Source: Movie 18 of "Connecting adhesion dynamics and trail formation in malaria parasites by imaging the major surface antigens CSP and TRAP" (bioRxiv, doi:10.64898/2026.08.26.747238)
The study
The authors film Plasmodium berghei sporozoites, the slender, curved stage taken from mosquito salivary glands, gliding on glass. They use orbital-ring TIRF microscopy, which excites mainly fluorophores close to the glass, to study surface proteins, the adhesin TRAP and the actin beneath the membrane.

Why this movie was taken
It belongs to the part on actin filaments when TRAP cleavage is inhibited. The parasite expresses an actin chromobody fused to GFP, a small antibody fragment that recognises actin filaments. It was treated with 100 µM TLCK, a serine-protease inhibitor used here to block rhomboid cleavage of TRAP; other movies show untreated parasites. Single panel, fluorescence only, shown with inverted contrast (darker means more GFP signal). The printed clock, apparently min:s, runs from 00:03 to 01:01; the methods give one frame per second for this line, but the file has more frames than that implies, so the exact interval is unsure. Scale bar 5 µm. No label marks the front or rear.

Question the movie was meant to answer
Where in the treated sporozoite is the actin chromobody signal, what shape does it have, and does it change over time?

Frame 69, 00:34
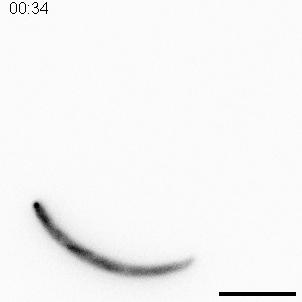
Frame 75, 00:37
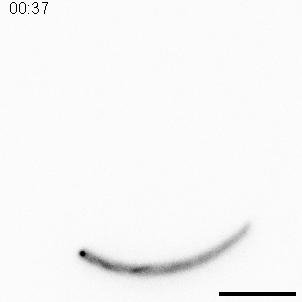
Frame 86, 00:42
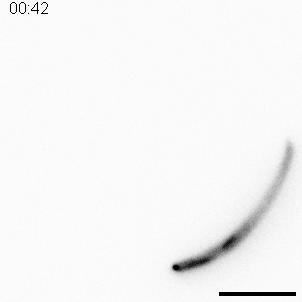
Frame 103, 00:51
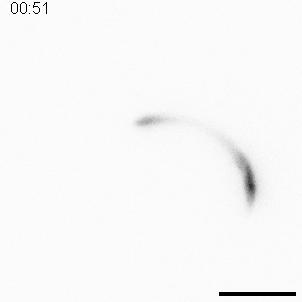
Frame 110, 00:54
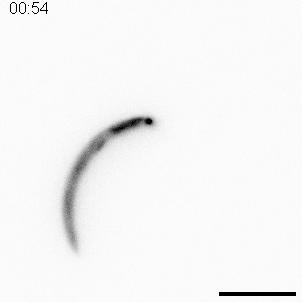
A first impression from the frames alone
A second rear actin streak emerges and becomes dominant as the terminal cap gets smaller. Seen: early in the film the rear has a large cap and one patch about 4 µm ahead. A weak shoulder appears around 00:31-00:34, is a separate streak by 00:37, is strong at 00:42-00:44, and is the darkest elongated structure from 00:51 to 01:01. The cap shrinks to roughly half its earlier area. In several frames (00:54, 00:58, 01:01) the streak is far darker than the mid-body, which uniform flicker cannot produce. Inference: filaments may leave the cap or be captured ahead of it, reorganising a round cap into the elongated rear strand seen in the apparently untreated parasites. Alternatively, rear tilt now presses that region to the glass.

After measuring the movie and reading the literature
Rear actin streak appears when parasite re-lands
In one drug-treated malaria sporozoite, a bright actin streak near the rear became prominent around the single moment when the cell peeled off the glass and settled back in a tighter curve; whether the streak was built then or only brought into view cannot be told from this movie.

What failed comes first. No movie has a reference channel in the same cell, so real gain of actin cannot be separated from closeness to the glass. My first preference, that the cell rolled and showed another face of a helical bundle, did not survive: neither streak nor patch shifted sideways, curvature did not predict either signal before lift-off, and the two rose together rather than in turn, here (rho 0.30) and in Movie 17 (0.44). Everything below is one cell and one event.

Malaria sporozoites glide by moving actin filaments rearward. The source paper says untreated cells carry a helical rear bundle, while TLCK-treated cells mostly show a dot at the tip; this movie is its printed dot example. The first reader saw a second streak grow as the dot shrank.

The late streak is real. At 1.2-2.6 µm from the tip its signal was mostly 1.1-1.4 times the mid-body before lift-off. Afterwards all 7 measured frames were at least 1.72 times, against 1 of 64 earlier frames reaching 1.6. Its absolute signal rose about 45%. The dot's bright area fell from 0.24 to about 0.1 µm².

The timing does not fit transfer. The dot shrank mostly before lift-off, while the streak showed no trend (rho 0.03 to frame 73). The streak then rose with no further loss from the dot, and detrended fluctuations are unrelated. Faint streaks also came and went earlier.

The first reader was not shown the key interval. From about 00:41 front and middle leave the glass; at 00:49 only the rear dot touches; by 00:52 the body is down again, the dot returning at 00:54. The cell is then more tightly curved by two measures, and the patch at 4 µm is weaker.

Altered contact is slightly favoured (50%) because the change brackets this event and the dot itself faded and returned with height. Real assembly is close behind (40%): middle and front were back on the glass, and the excess persists in brighter frames that reach deeper. Those frames cannot decide, as only two late ones exist and their values overlap earlier ones.

The late layout resembles untreated Movie 17, whose streak is clipped. Fig. 7B stops at 25 s and Fig. 7C gives one class per cell. Yee 2022 already reported rear signal infrequently developing during motility. New here is only the coincidence with re-landing in one treated cell. It suggests, but does not show, that actin class in TIRF may vary within a cell; two-angle TIRF with a cytosolic reference in more re-landing cells would test it.

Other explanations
1) Real assembly or capture of filaments at 1-3 µm around detachment (about 40%). For: absolute streak up about 45% while mid fell; excess persists in bright frames; no sign of roll in lateral position; Yee 2022 S6 Fig reports rear signal developing in a motile cell. Against: coincides with a contact and curvature change (1 of 1); patch falls at the same event; no reference channel.
2) Direct transfer from the shrinking cap (about 5%). For: raw anticorrelation. Against: cap loss comes first, streak gain has no cap loss with it, detrended correlation absent.
3) Only rear-down tilt (about 4%). For: fits f84-103 and f120-126, when the mid-body dims. Against: f110-118.
4) Flicker, clipping or compression artefact (about 1%). Against: flicker frames excluded, late streak not clipped, stable in 7 of 7 frames.
Cap decline is separate: bleaching, unbinding or true loss, not resolved. It stays near 0.1 µm² even when the cap is the only contact (f97-101, f129-133), so height alone is unlikely.

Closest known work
Nearest: PMC9439217 (Yee 2022; opened, keyword passages). Same species and probe. Localisation mostly constant during motility, infrequent changes; S6 Fig legend: a signal develops at the back of a motile sporozoite with time. Same: rear actin signal rising in one moving cell. Different, and what is left as new: TIRF, TLCK, cap and streak resolved separately, and the change coinciding with detachment and re-landing in 1 cell.
PMC12019134 (opened, passages): cryo-ET, F-actin builds up at the basal pole of P. falciparum sporozoites; static.
PMC4943629 (opened, passages): actin-dependent coronin at the rear of motile sporozoites; different marker.
PMC12884444 (opened, passages): traction peaks at the rear, force drops precede speed peaks; no actin imaging.
PMC6372287, PMC5375643 (Toxoplasma chromobody): listings only, not opened.

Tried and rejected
Gradual growth from 00:31: no trend before f74. Cap/streak exchange: gone after detrending. Body roll, which I favoured at first: no lateral shift, no curvature-signal link, streak and patch correlate positively. Flicker gain as depth gauge: works on the lifted body (8-10x at f96, f98) but late n=2 and the values overlap earlier ones. The same test in Movie 17 gave streak ln ratios of -0.13 to -0.35 in 8 of 8 flicker frames, but its streak is clipped, in up to 380 of 812 pixels, so this is not evidence. Movie 17's earlier zero saturation count was wrong: its threshold lay above the background-subtracted clip level. Cap shrinkage as pure height: still small when the cap is the only contact. The paper's 80%-of-maximum area: frame-dependent (0.05-0.35 µm² in most non-flicker frames) but clipped, so not comparable with Fig. 7D. Movies 11-12 as membrane reference: saturated. A few frames (79, 83, 84, 99, 100, most after 126) were not traceable.

